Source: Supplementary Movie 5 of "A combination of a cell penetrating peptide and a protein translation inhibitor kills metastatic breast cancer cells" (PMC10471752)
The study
The authors apply NAF-1 44-67, a cell-penetrating peptide derived from the human NEET protein NAF-1 (CISD2), to cultured human breast cell lines. They compare cell death, movement, vesicles and cellular protrusions between lines, with or without cycloheximide (CHX), an inhibitor of protein synthesis.

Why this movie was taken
It is the CHX-only condition for MDA-MB-157, a human metastatic breast cancer line; companion movies show the same line with the peptide alone and with peptide plus CHX. Cells growing in a 96-well plate were treated with 100 µM CHX, without peptide, and imaged live at 37 °C and 5% CO2 on a BioTek Lionheart FX. Single panel: grey is the transmitted-light (phase contrast) image; red is propidium iodide (PI), a dye used here to measure cell death, which stains the nucleic acids of cells whose membrane has become permeable. The printed clock (h:min:s) runs from 0:00:00 to 19:52:17. Scale bar 100 µm.

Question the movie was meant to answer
How do MDA-MB-157 cells look and behave over about 20 h in CHX alone, and does the number of PI-stained cells change?

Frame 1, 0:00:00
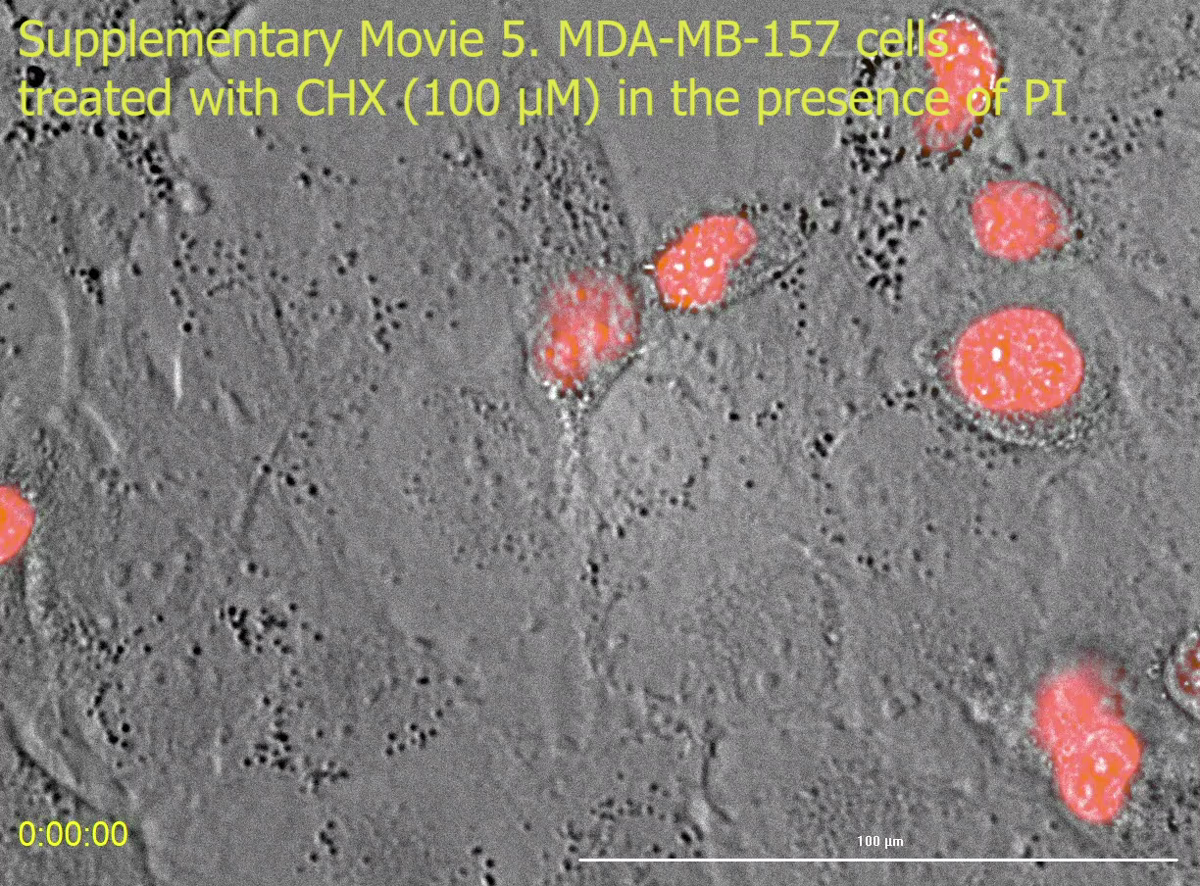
MDA-MB-157 cells are adherent, metastatic breast cancer cells that spread on plastic and move by remodelling actin and adhesions while trafficking vesicles through the cytoplasm. CHX blocks elongation on cytosolic ribosomes, so existing proteins are not replaced as they turn over. In other cells, short-lived survival proteins such as MCL-1 and c-FLIP are among the first to fall. With no peptide present, this movie asks how long the cells keep their membranes intact, their shape and their movement on the proteins they already have, giving the baseline for the peptide-plus-CHX condition.

At the start, most of the layer is alive by the PI criterion: broad, thin, overlapping cells exclude the dye, and dark granules, probably lipid droplets or lysosome-like vesicles, cluster around smooth oval areas that are likely nuclei. About eight bodies already stain strongly with PI, with a fainter one at the field's edge, so these cells had lost their membrane barrier before or around the first image. The largest stained body, about 20 µm across, fills what looks like a whole nucleus, with a rim of granular, shrunken cytoplasm. These deaths cannot yet be attributed to CHX; they set the count against which new PI uptake must be judged.

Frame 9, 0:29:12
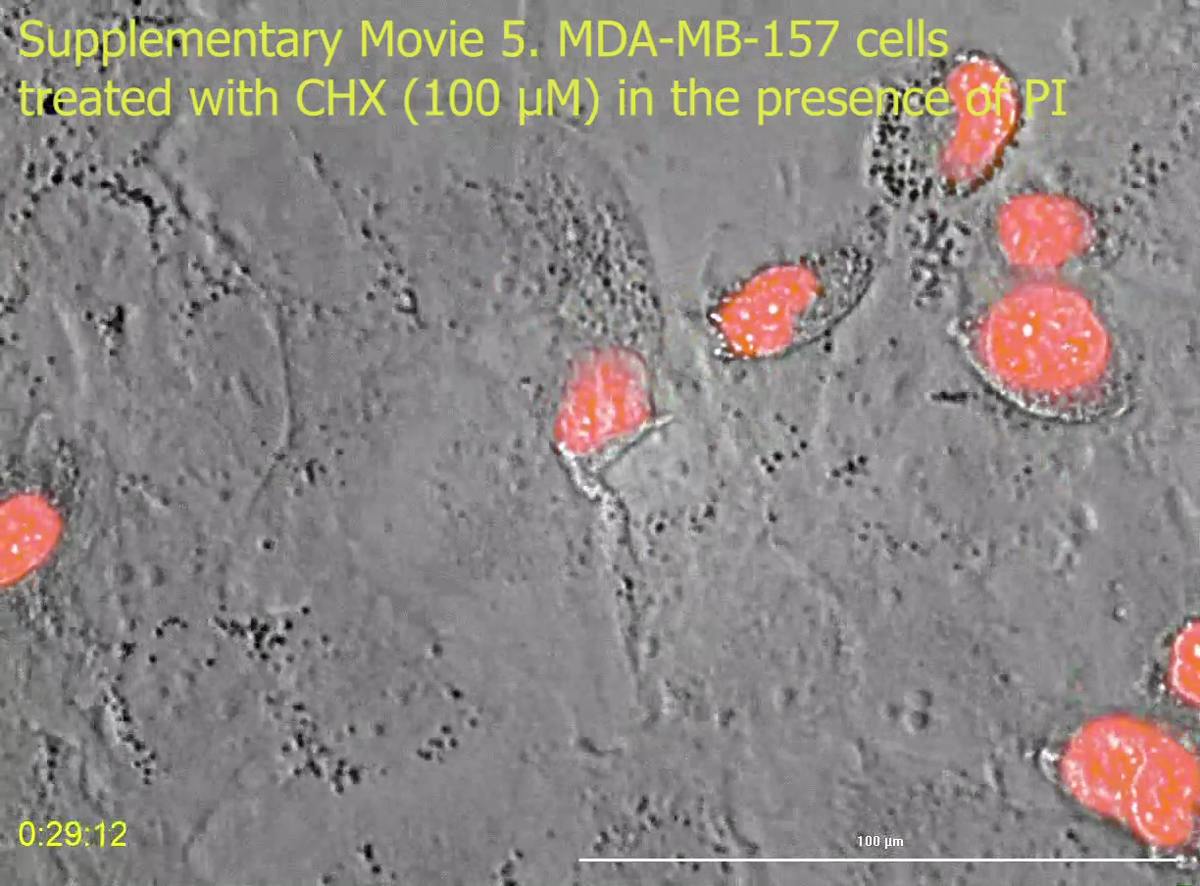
The living MDA-MB-157 cells are still moving and remodelling their edges half an hour in, so they can evidently run actin, adhesions and vesicle transport on proteins made before the block, if CHX has already taken effect. A curved cell margin becomes distinct in the left part of the layer, dark granules regroup within spread cells, and the broad cells continue to exclude PI.

The stained dead bodies change spacing: the two central ones end about 9 µm farther apart, while the largest and the smaller one above it come to touch. Because they move by different amounts and directions, stage drift cannot explain it all; living cells beneath or beside them are probably carrying them.

The faint body at the right edge stains strongly within the first ten minutes. PI entering an already leaking cell would fit, but the paired body next to it turns and sharpens over the same minutes, so rotation or focus bringing an already stained nucleus into view fits equally well. No previously unstained cell clearly becomes PI-positive, so there is no sign yet of CHX-induced death.

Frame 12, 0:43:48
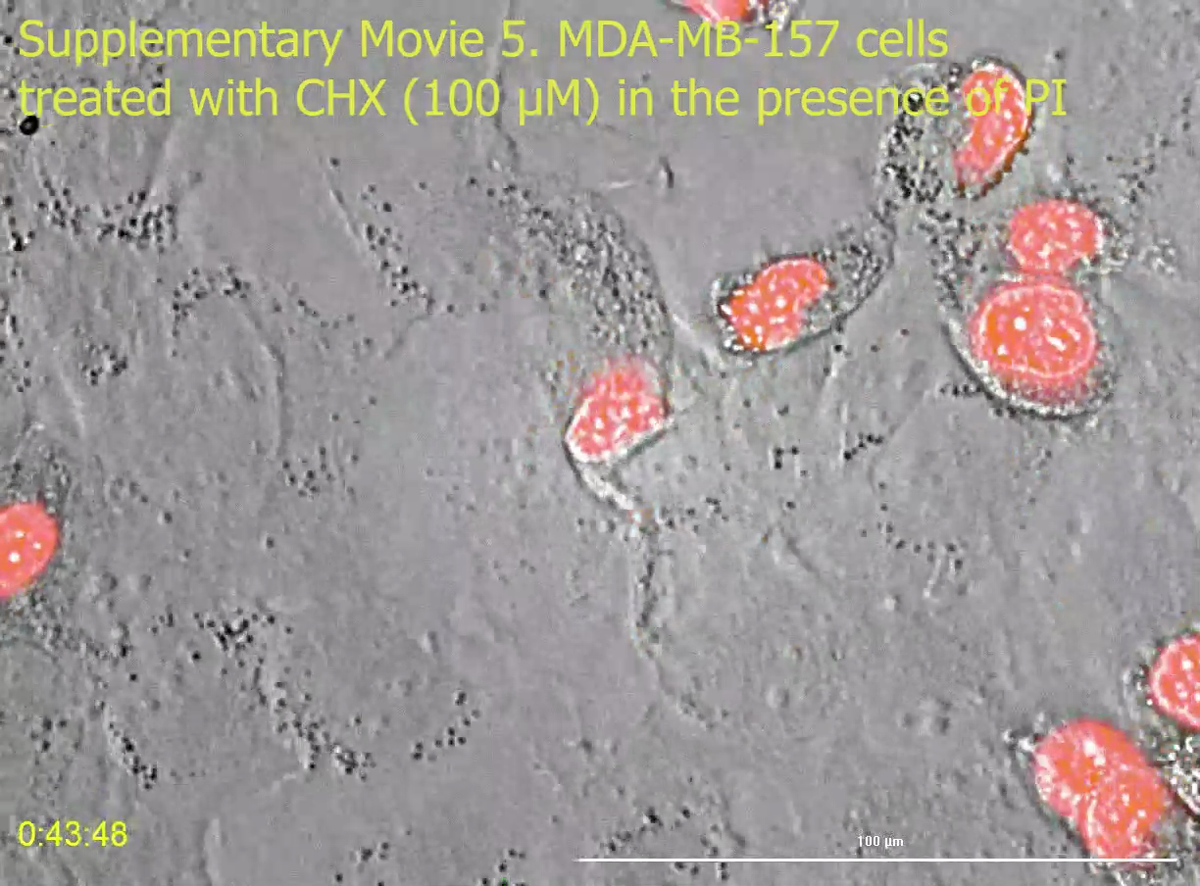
The living MDA-MB-157 cells keep transporting vesicles and shifting position at about 44 minutes, so the motors, cytoskeleton and energy supply they already have still suffice. In the spread cell beneath the largest dead body, scattered dark granules gather over about ten minutes into an arc around a smooth oval roughly 25 µm across, probably its nucleus. Transport along microtubules toward the cell centre, or the nucleus moving and pushing granules aside, could produce this; a slight focus change may also sharpen the outline.

The dead bodies keep drifting in different directions: the bilobed one and its neighbour at the field's edge move inward by about 4–5 µm, while the smaller body above the largest one shifts the opposite way. This again suits passive carriage by moving live cells.

An already PI-positive body enters at the upper edge, raising the count in view without showing a new death. The spread cells still exclude PI.

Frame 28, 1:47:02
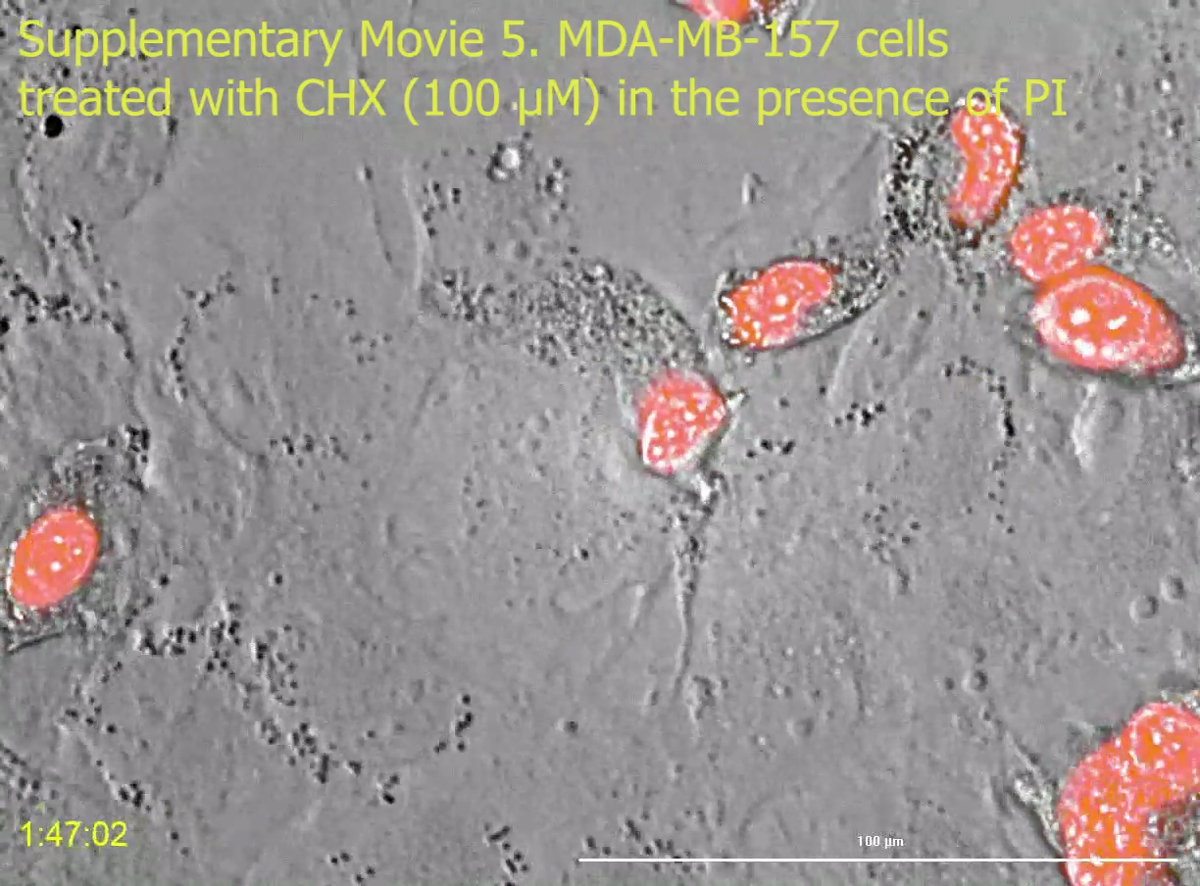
The living MDA-MB-157 cells remain motile and exclude PI almost two hours into the movie, so proteins they already have still support transport and edge remodelling, assuming translation is blocked. Granules in the spread cell beside the largest PI-positive body loosen, collect, then line the opposite side of its probable nucleus by 1:47. Part of this arc becomes visible as the stained body moves away.

That body stays nearly still until about 1:13, then shifts roughly 12 µm and elongates. The central PI-positive cell moves about 10 µm while its attached granular cytoplasm swings round and its process straightens and gains fine side strands. This coordinated reshaping makes the earlier purely passive explanation less secure: living neighbours may be pulling adherent corpses, but some PI-positive cells might retain contractile activity. Membrane permeability alone cannot distinguish these.

The bilobed body and its edge neighbour come together around 1:13 without adding to the count. No spread cell visibly becomes PI-positive, so CHX alone still shows no new killing here.

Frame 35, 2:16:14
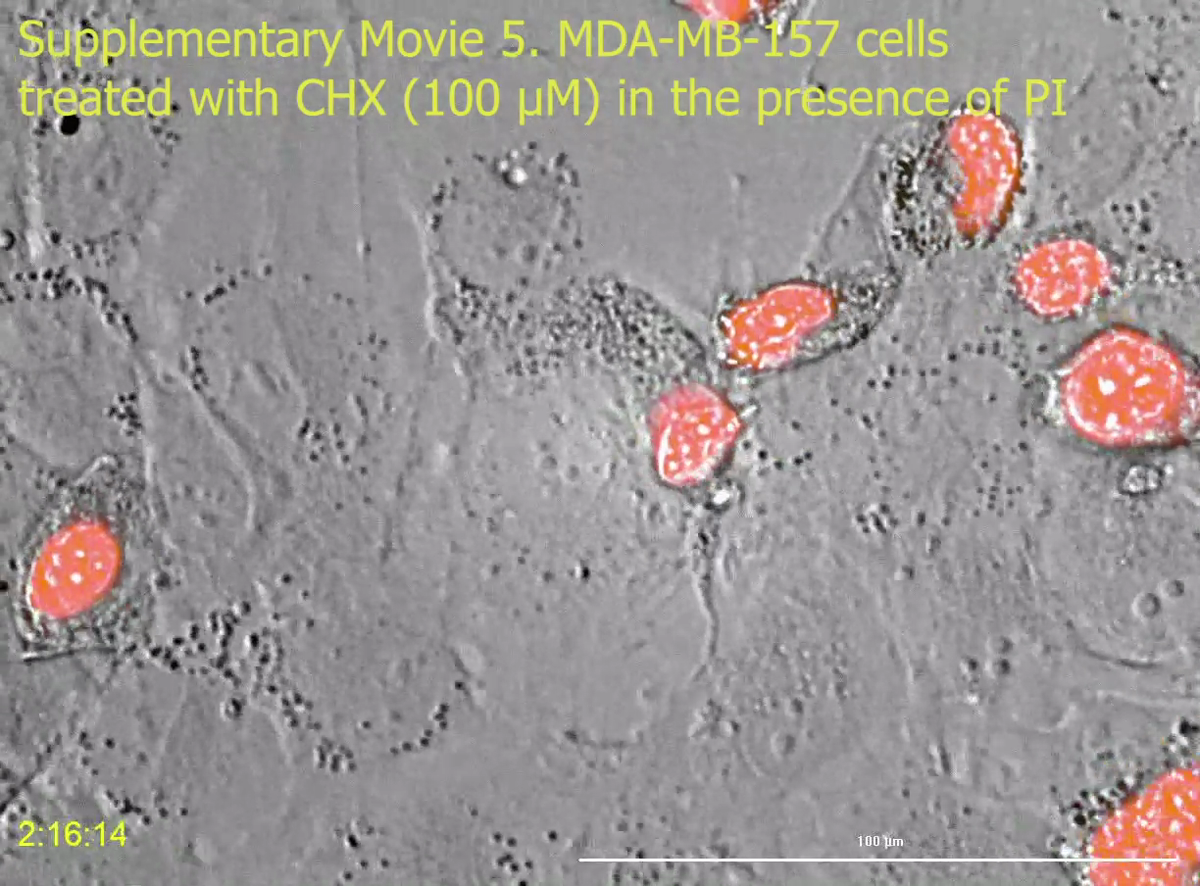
The living MDA-MB-157 cells still redistribute vesicles and remodel their surfaces after more than two hours in CHX, and they still exclude PI. The granular arc beside the largest PI-positive body breaks up, with its granules scattered through the spread cell by 2:16. Elsewhere, granules come to outline another smooth oval about 25 µm across, probably a nucleus. These opposite changes argue against uniform perinuclear collapse and fit continuing transport and nuclear movement.

The largest body moves steadily about 12 µm, parting from its smaller neighbour around 2:01–2:06 and becoming rounder. The pale fold next to it, probably a membrane ruffle of a living cell, fades meanwhile, so release from a neighbour's pull could explain the rounding; rotation is also possible. A granular fragment about 8 µm wide appears beside it from 1:57–2:02 without taking up PI; its origin is unclear.

The bilobed body moves partly out of view, so less PI area at that edge does not mean recovery. No new PI-positive cell appears.

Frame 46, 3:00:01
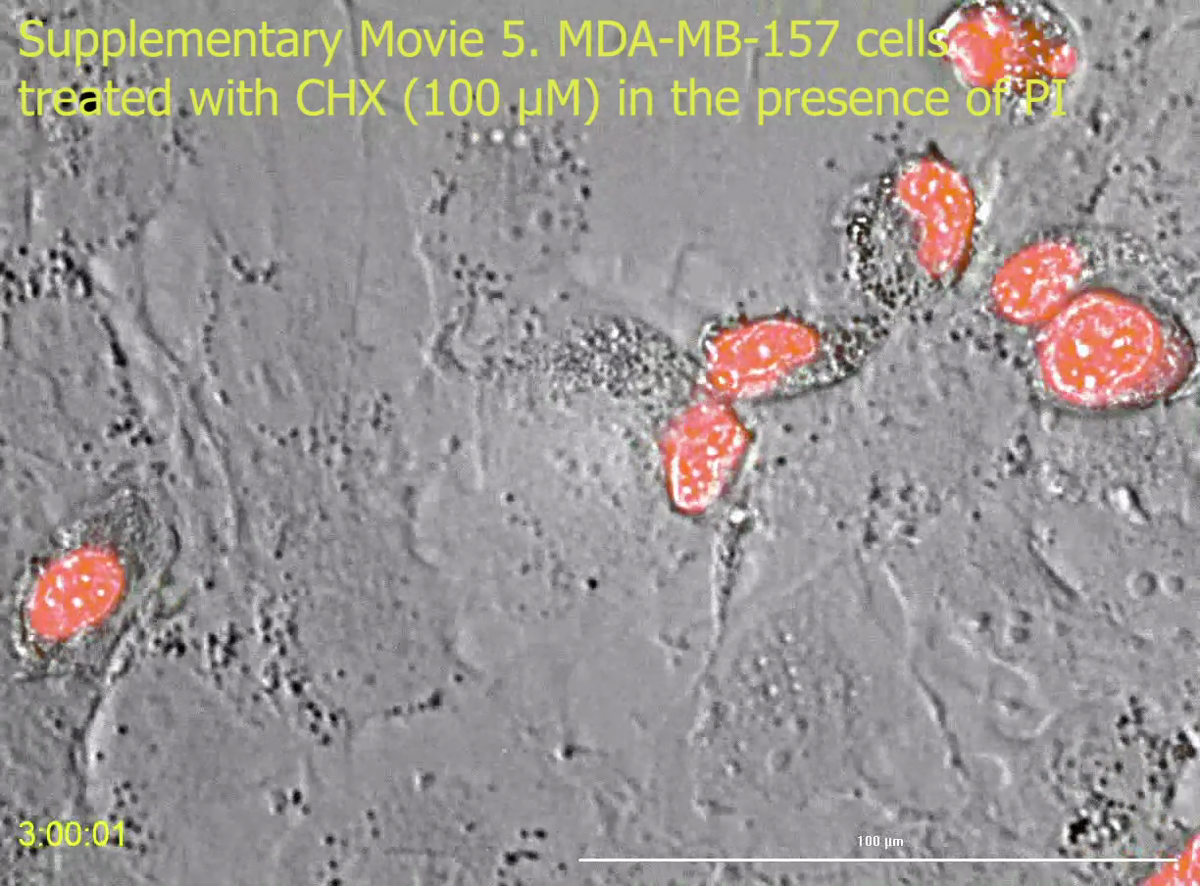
The living MDA-MB-157 cells keep moving vesicles and reshaping their edges at three hours, still excluding PI, so the proteins they already have remain sufficient if CHX is blocking synthesis. In the spread cell beside the largest dead body, granules ring a smooth oval about 30 µm across by 2:26–2:31, probably its nucleus, and are looser by 3:00. This repeated gathering and dispersal looks like ordinary transport rather than progressive collapse.

The largest PI-positive body closes on its smaller neighbour and touches it again by 3:00. A paler PI-stained crescent now flanks its brighter-rimmed nucleus, perhaps cytoplasmic RNA or leaked nucleic acid, though rotation could also expose it.

An already stained body comes into fuller view at the upper edge by 2:41, then shifts roughly 16 µm in five minutes while its contents reorient. That jump suits a loosely attached corpse tumbling, unlike the slower drift of the others. No spread cell becomes PI-positive.

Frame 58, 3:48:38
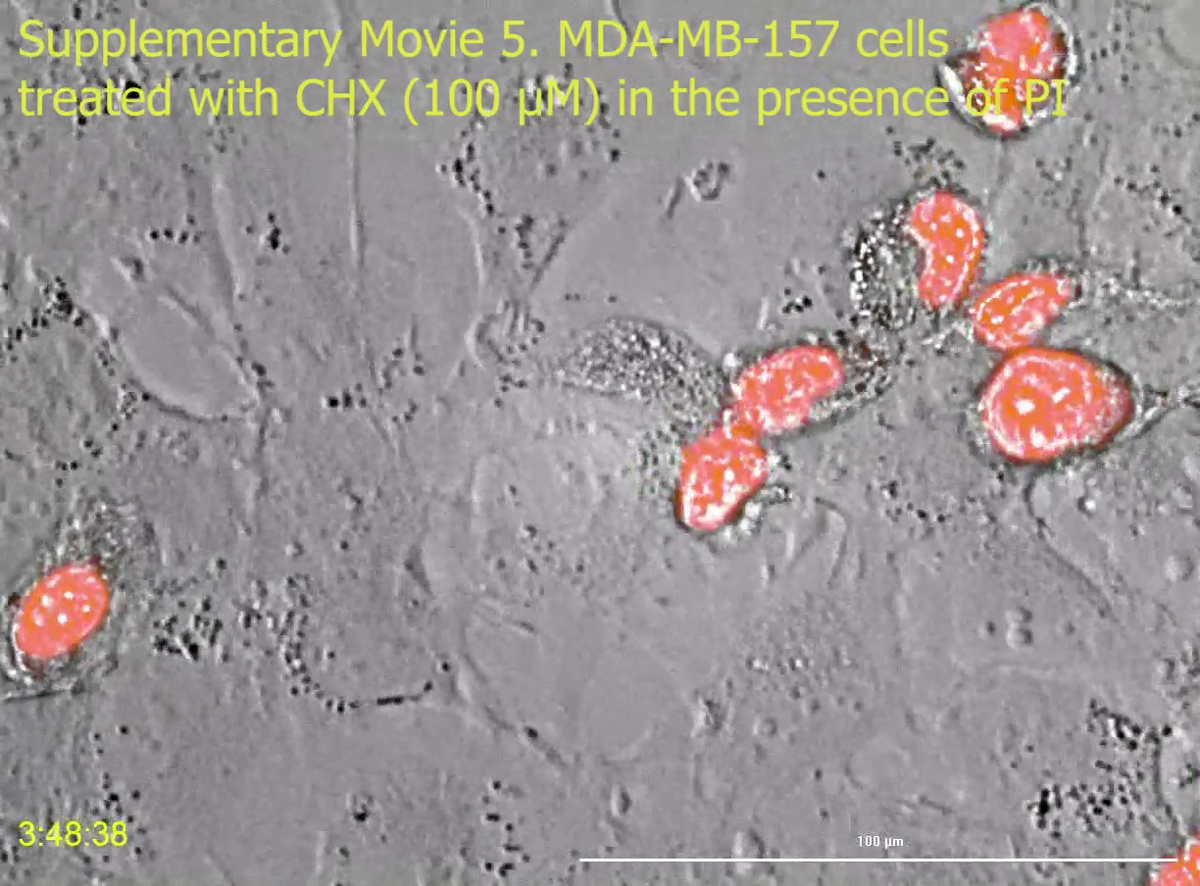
The spread MDA-MB-157 cells remain motile and exclude PI at nearly 3:49, still living on the proteins they have. In the left part of the layer, two cell margins part from about 3:34, opening a smooth lens-shaped area about 35 µm long between them. This could be a gap between retracting neighbours or a thin lamella; phase contrast cannot settle which.

The clearest change is in the lower central PI-positive cell. Its process stays long until about 3:24, roughly halves by 3:34, curls by 3:39 and lies as a short, folded remnant against the body by 3:49. Loss of the tip's attachment followed by elastic recoil would fit; residual contraction or pulling by live neighbours is also possible, so this does not show that the dead cell is active.

The largest body shifts about 13 µm and comes to trail a taut granular strand, suggesting it is still anchored while being dragged. The loose upper body keeps turning. The PI-positive bodies in view are the same eight, so CHX alone still shows no new death.

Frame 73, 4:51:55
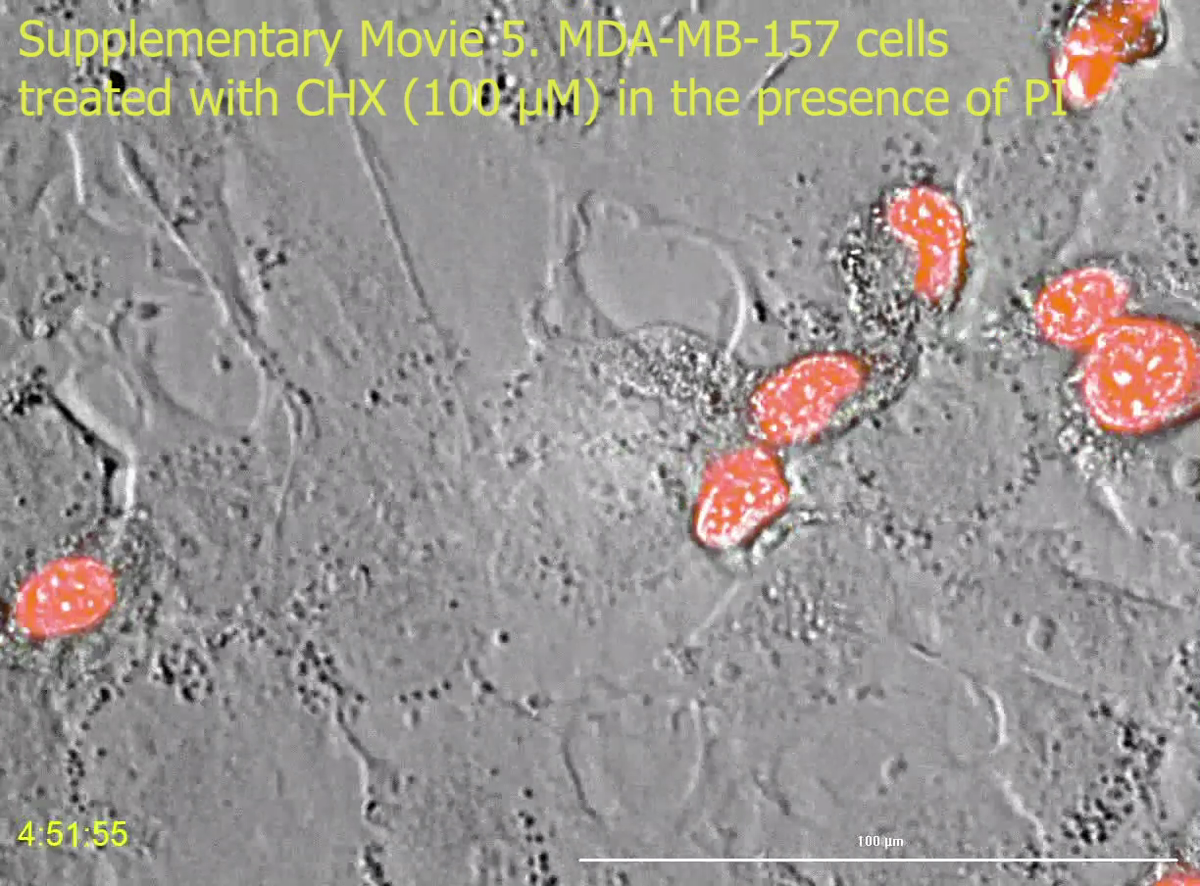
The spread MDA-MB-157 cells are remodelling their margins more conspicuously after almost five hours in CHX, and they still exclude PI. Around the lens-shaped area on the left, thin outlines become thick, curved folds from about 4:27 to 4:52. By 4:42 a second smooth area, finally about 27 µm across, takes shape beside the central corpse's granular process. Ruffling or folding of retracting edges would fit, as would opening gaps; focus may sharpen them, but the changing shapes imply real remodelling. Weaker adhesion under CHX is not needed to explain this: in a companion movie, an untreated cell of this line also draws in between taut processes at about five hours.

The largest PI-positive body parts from its smaller neighbour by 4:27. A fine strand tying that neighbour to the kidney-shaped corpse is lost between 4:27 and 4:42; the neighbour then rounds, moves away and rejoins the largest body by 4:52. This order favours passive tension and release of a tether over contraction by dead cells. The same eight stained bodies remain in view, with no new PI uptake.

